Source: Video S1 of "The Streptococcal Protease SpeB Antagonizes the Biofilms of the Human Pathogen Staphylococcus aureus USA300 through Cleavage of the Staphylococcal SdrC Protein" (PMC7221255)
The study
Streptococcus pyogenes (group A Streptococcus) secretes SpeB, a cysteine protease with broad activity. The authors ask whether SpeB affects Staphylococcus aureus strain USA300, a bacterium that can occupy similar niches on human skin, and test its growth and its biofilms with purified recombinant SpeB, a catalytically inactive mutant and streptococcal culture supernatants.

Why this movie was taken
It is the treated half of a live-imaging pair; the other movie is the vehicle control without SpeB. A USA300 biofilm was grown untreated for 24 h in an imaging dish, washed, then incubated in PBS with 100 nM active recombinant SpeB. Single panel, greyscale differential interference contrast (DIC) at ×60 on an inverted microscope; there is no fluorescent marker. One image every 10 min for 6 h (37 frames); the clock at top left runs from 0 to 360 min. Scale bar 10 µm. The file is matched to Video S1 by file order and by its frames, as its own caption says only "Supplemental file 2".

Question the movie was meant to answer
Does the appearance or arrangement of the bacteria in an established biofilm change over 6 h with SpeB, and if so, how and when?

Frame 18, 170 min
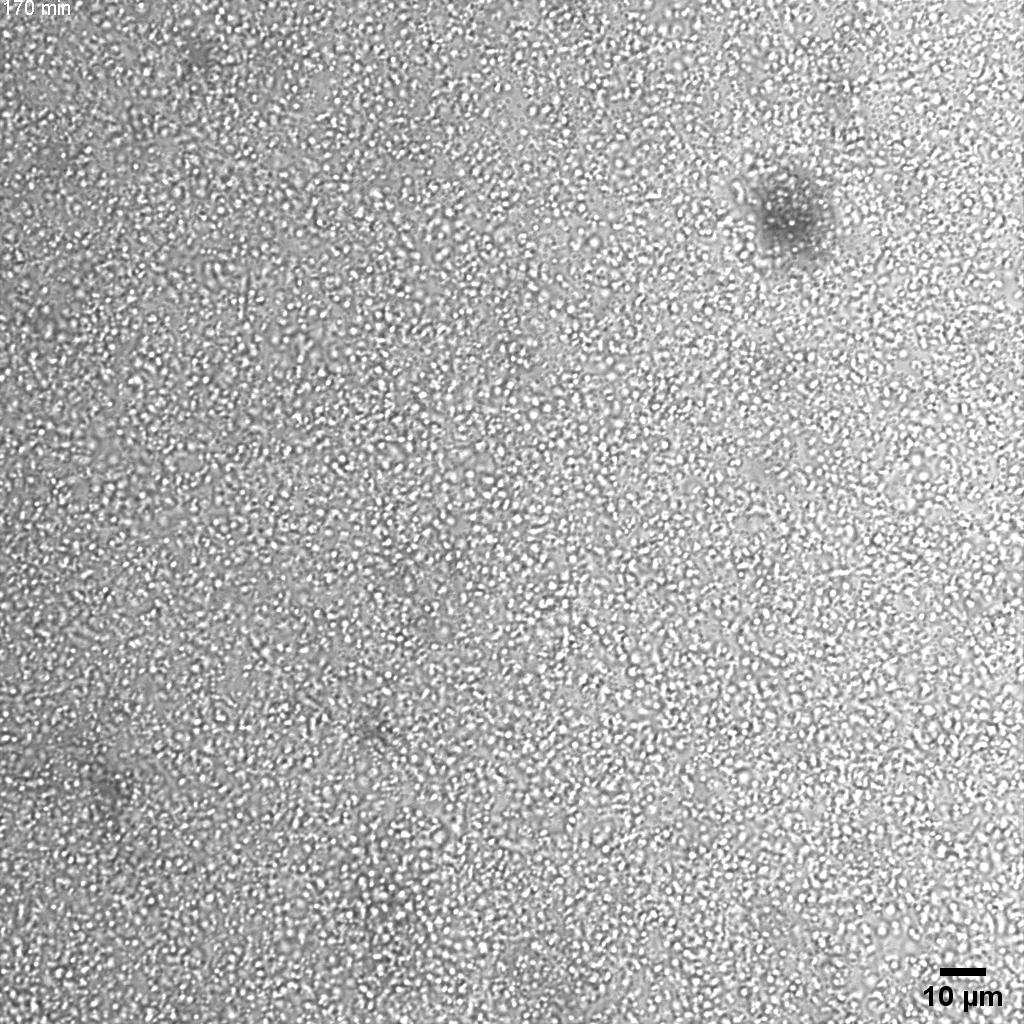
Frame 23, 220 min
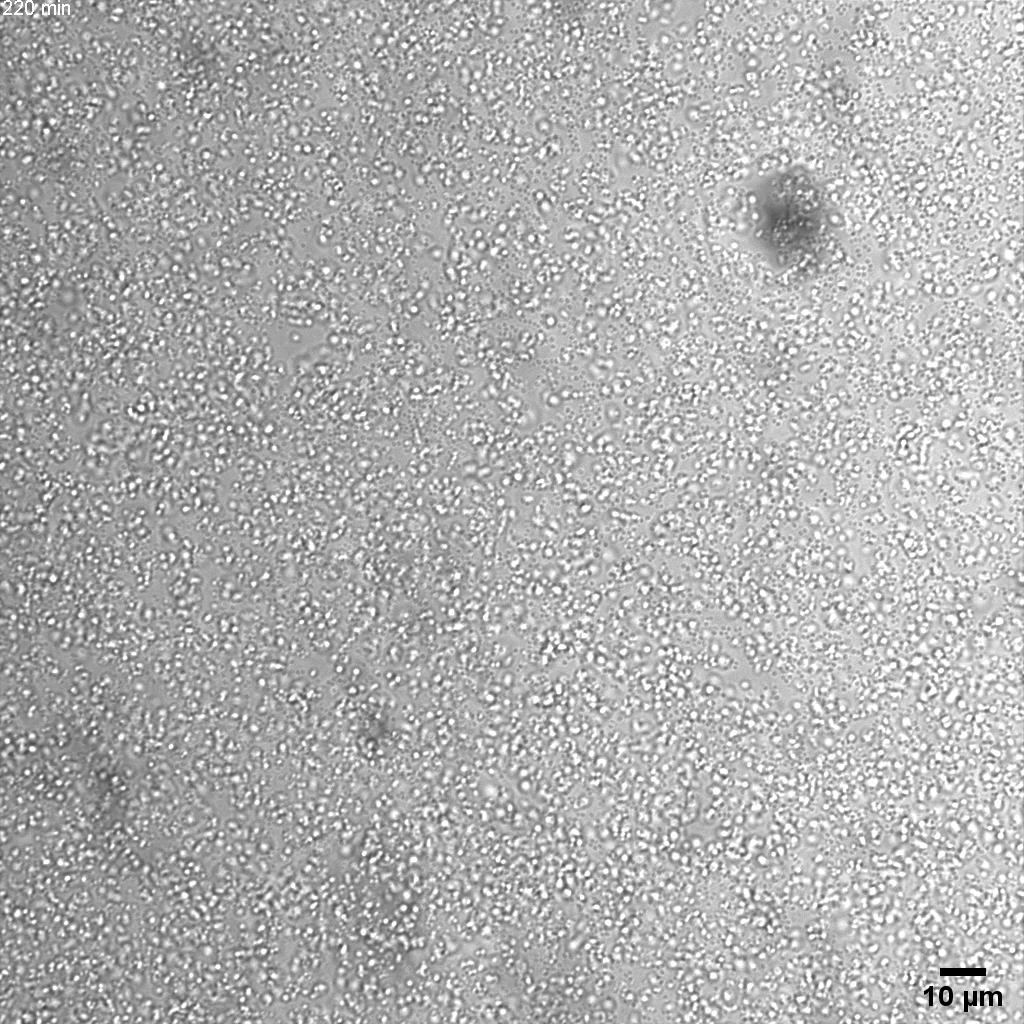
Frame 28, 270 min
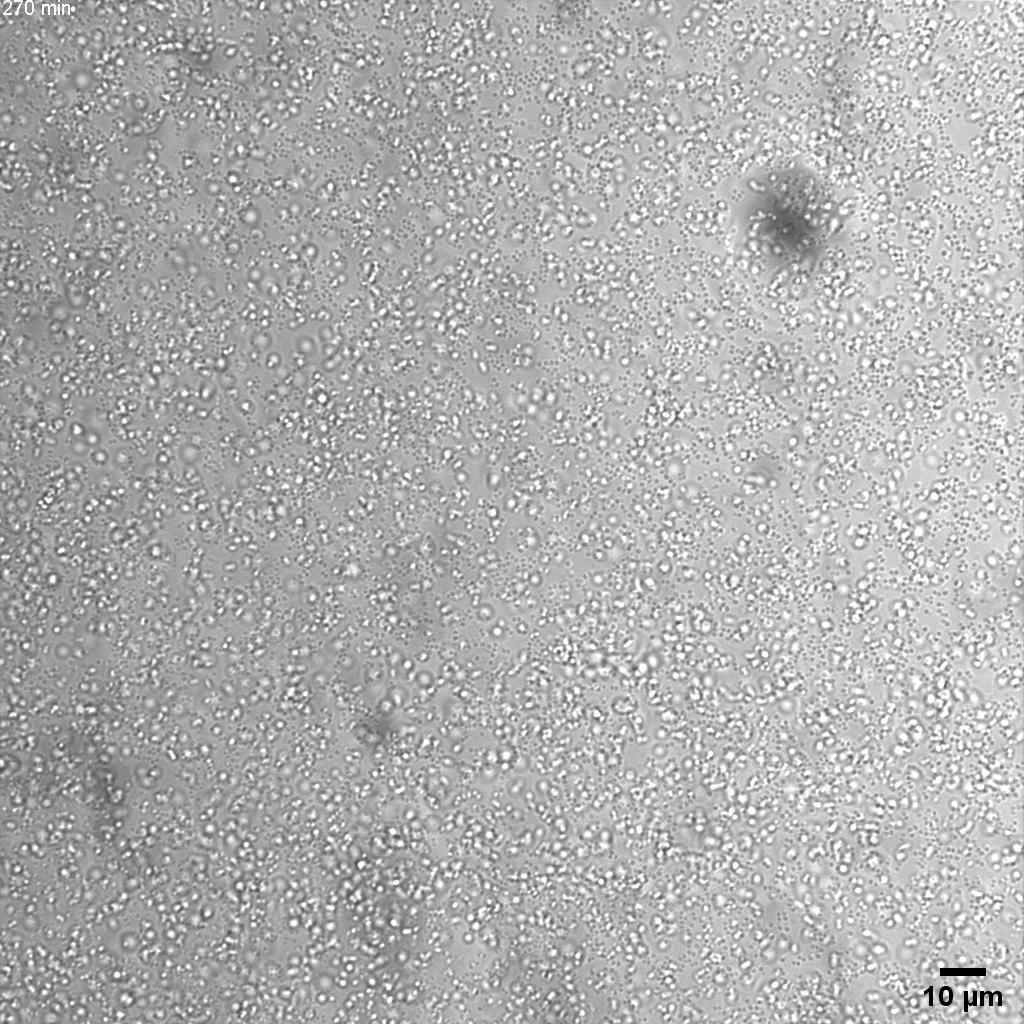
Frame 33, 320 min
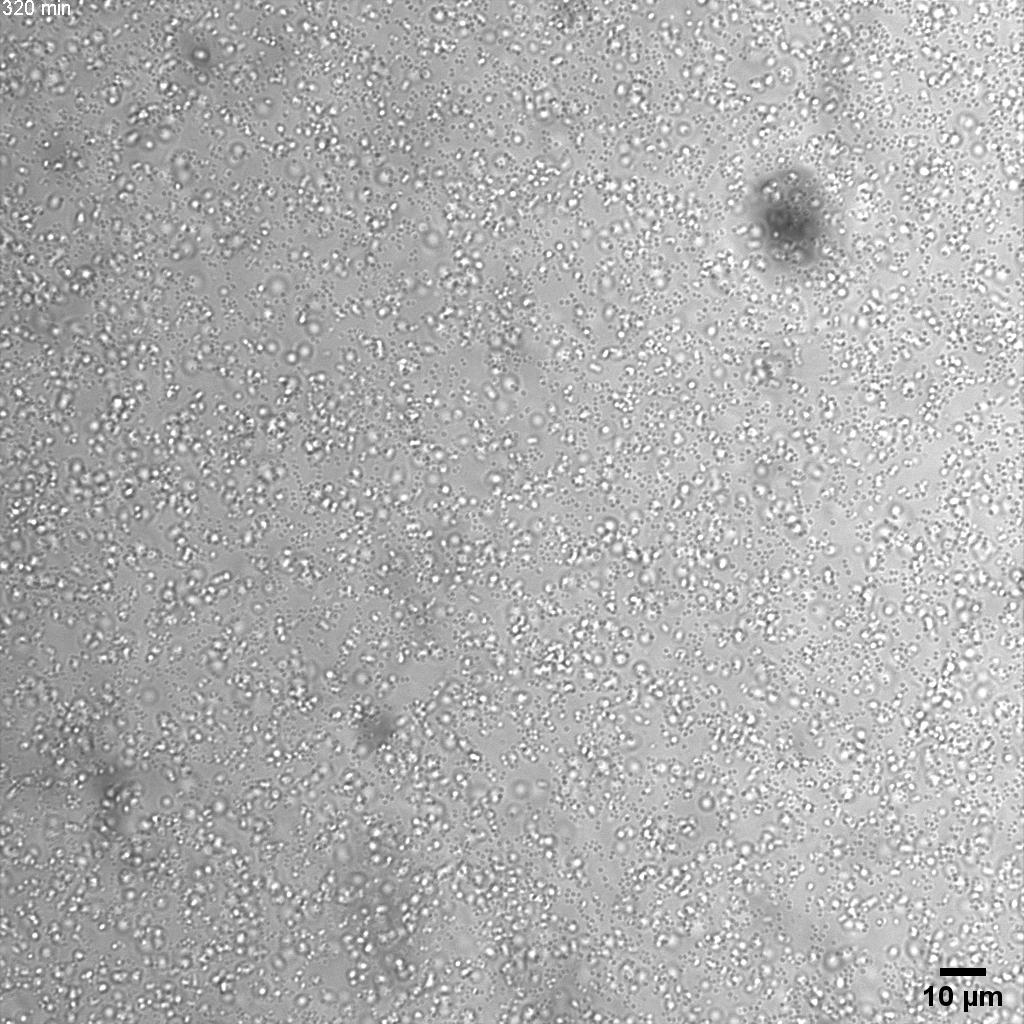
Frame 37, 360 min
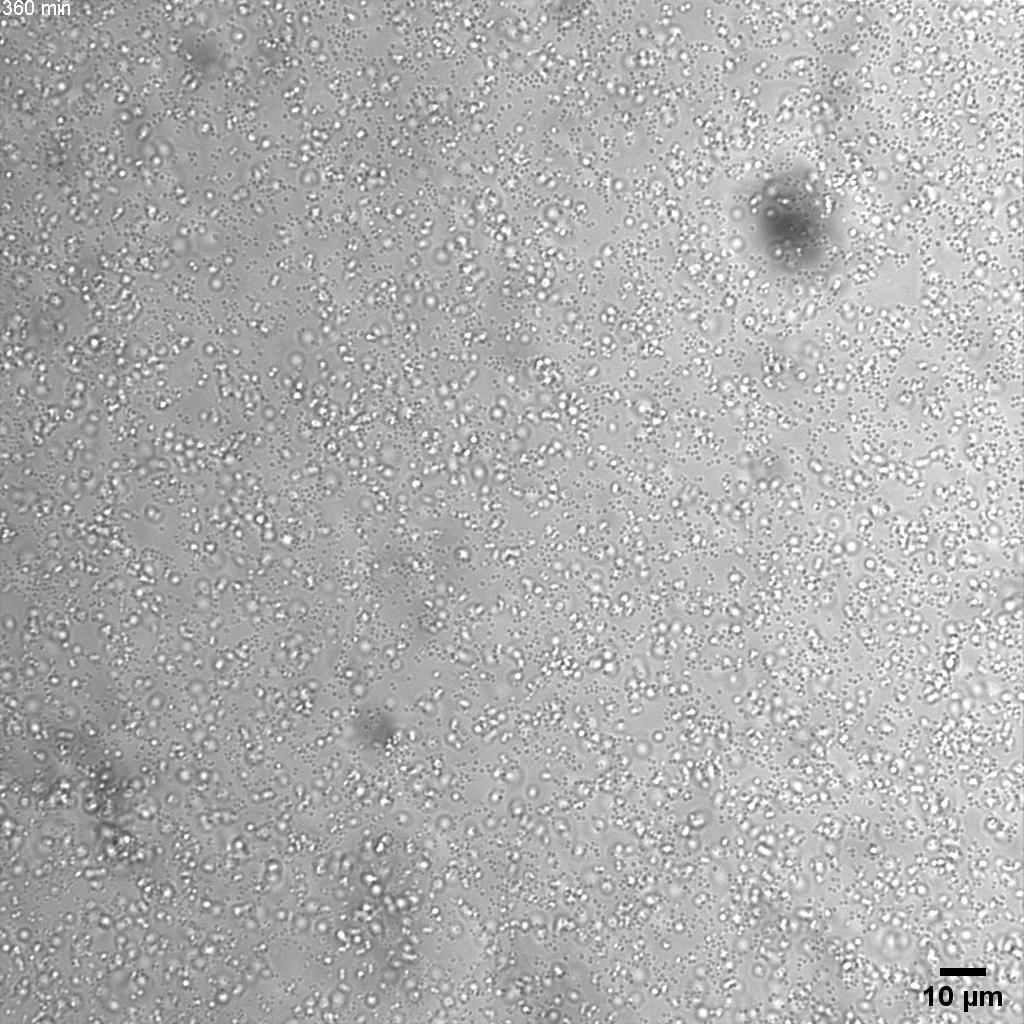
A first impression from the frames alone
Bright cells thin only about 90 min after the last pile has gone. Seen: the carpet stays dense from 90 to 170 min, then bright cocci fall steadily to less than half, and more of them carry blurred rings. Known: freed cocci should reach a settled height distribution within minutes, so simple release does not explain an hours-long trend. Inference: a second slow step may act. Small clumps may split into lighter single cells that spread higher above the dish, perhaps helped by the bacteria's own autolysins. Other options are late cutting of tougher links, slow convection out of the field, or slow lysis. The first option predicts smaller bright bodies and a taller cell cloud, not fewer cells in total.

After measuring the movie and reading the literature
Loose bacteria thin out late under SpeB
In the one treated movie, after the protease has broken the biofilm's piles into loose cells, about seven in ten of the bright cells in view disappear over the next three hours; why they go, and whether the start at about 165 min is biological or tied to a lighting jump seen in both dishes, is not tested.

No test here identifies the cause: flow, cell numbers through the depth and enzyme removal cannot be read from one plane, and there is one treated movie. What can be shown is this. A SpeB-treated S. aureus biofilm first loses its piles and later its loose cells. After 170 min bright cocci fall from 2811 to 808 in the field (-71%), in 16 of 16 tiles, while the vehicle field falls 7%. The decay is near exponential with a half-time of about 92 min. The image of 1595 registered base cells keeps almost the same shape from frame 10 to 37, apart from a slight late change of its ring, so gross focus drift is not the reason.

The lag is less secure. The treated/vehicle ratio is flat from 90 to 170 min and breaks at 165 min. In those frames brightness jumps in both dishes and apparent cell size and contrast change. Neither dish shifts by more than 1 px, which argues against a knock and for a lamp or exposure change; the Methods do not say. The sharp onset may therefore be partly a change of scale. Piles are gone by 40-60 min, earlier than first read.

The vanishing cells are already loose: they hold position over 10 min only 1-2% above chance, against 9-12% late in the vehicle. But they were nearly as loose from 90 to 160 min without thinning, which counts against looseness alone as the explanation. The first reader's preferred step, clumps splitting into singles, predicts larger bodies early than crowding gives. In 15 of 15 superpositions of late frames, bodies are as large as or larger than in real frames of similar density. Remaining cells do not fade, so gradual lysis gains no support; abrupt lysis stays open. The blurred share rises from 0.067 to 0.121, beyond crowding, but the number falls: a taller cloud is allowed, not shown.

I favour transport of loose cells out of the plane (about 35%), barely ahead of continuing enzyme action (about 30%). SdrC is already cut at 2 h (Fig. 7), before the thinning.

The paper reports conversion to single cocci by 6 h and shows the sparse end state in Fig. 4, without a time course. Hours-long protease detachment of S. aureus biofilm is known (PMC2329812). What remains new is a timing in one movie with a confounded onset. Decisive tests: a repeat with constant lighting, z-stacks with total counts, tracer beads, and SpeB wash-out at 90 min.

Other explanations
(1) Continuing SpeB action on a second class of links, or a slow supply and loss of cells. For: thinning only with SpeB; enzyme-dependent loss at 24 h (Fig. 2C); the lag has no mechanical trigger visible. Against: bright cells already exchange within 10 min; SdrC in the biofilm is already cut at 2 h (Fig. 7), before the thinning, so that target need not be the late one. No wash-out test. About 30%.
(2) Clumps splitting into lighter single cells, with or without autolysins (the first reader's choice). For: mean body area falls 24.4 to 20.4 px; blurred share rises beyond crowding. Against: 15 of 15 superpositions of two late frames (2005-2350 bodies) give mean area 22.6-23.7 px, while real frames 23 and 24 (2369 and 2159 bodies) have 22.5 and 22.2 px; crowding alone accounts for the size fall and there is no excess of clumps. Cell chains of two or three could still be missed. No atl mutant. About 10%.
(3) Lysis. For: would lower the number. Against: remaining cells do not fade; planktonic growth was not inhibited. Abrupt single-cell lysis is not excluded. About 10%.
(4) Focus or optical artefact. For: optics change at frames 17-18; small late change in the base-cell ring. Against: no focus step; vehicle stays flat through the same event. About 15% for the trend; about even odds for the sharp onset time.

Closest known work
Nearest opened besides the source: PMC2329812, proteinase K detaches an established S. aureus biofilm over 12 h, imaged at 6 and 12 h; same hours-long protease-driven loss, but under flow, confocal, without single-cell counts or a lag. Left as new here: only the time course (pile loss within about an hour, a lag, then loss with a half-time of about 92 min) in one movie.
PMC7221255 (source, opened): same movie; conversion to single cocci by 6 h, not the late loss or its timing.
PMC4263513 (opened): aureolysin, ScpA and SspB disperse 24-h biofilms of the USA300 strain LAC; endpoint 24 h later.
PMC3795244 (opened): Esp cleaves Atl murein hydrolases and disassembles biofilm; there a protease lowers autolysin function, which weighs mildly against the autolysin idea. No live kinetics in the passages read.
PMC3081844, PMC3233586 (abstracts only): SpeB disperses GAS's own biofilms.
PMC6960292 (abstract only): nuclease-driven 'exodus', an early growth-stage detachment.

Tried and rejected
Focus drift: registered and isolated base-cell profiles, no step, slight late ring change. The registered template is made from late frames, so its early amplitude (falling to -0.085 at frame 10) mixes covering and turnover of base cells and was used for shape only. My earlier idea that bright base cells inflate the pre-event count is not supported from frame 10 on: those cells already look dark there; frames 1-9 stay open. Mechanical knock: no shift above 1 px at the event in 2 of 2 movies. Crowding null: explains the size fall, not the ring share. Directional flow: no consistent alignment, few objects late. First blur measures (LoG scale of 4 or more; soft-blob counter) missed blurred cells that are visible and were replaced by the ring-radius measure checked on frame 37. Registration to frame 1 is lost by about frame 12, so loss of the original base layer could not be tracked; dark base cells of frame 29 are refound at frame 37 only 23% above chance, so the base layer may also turn over.

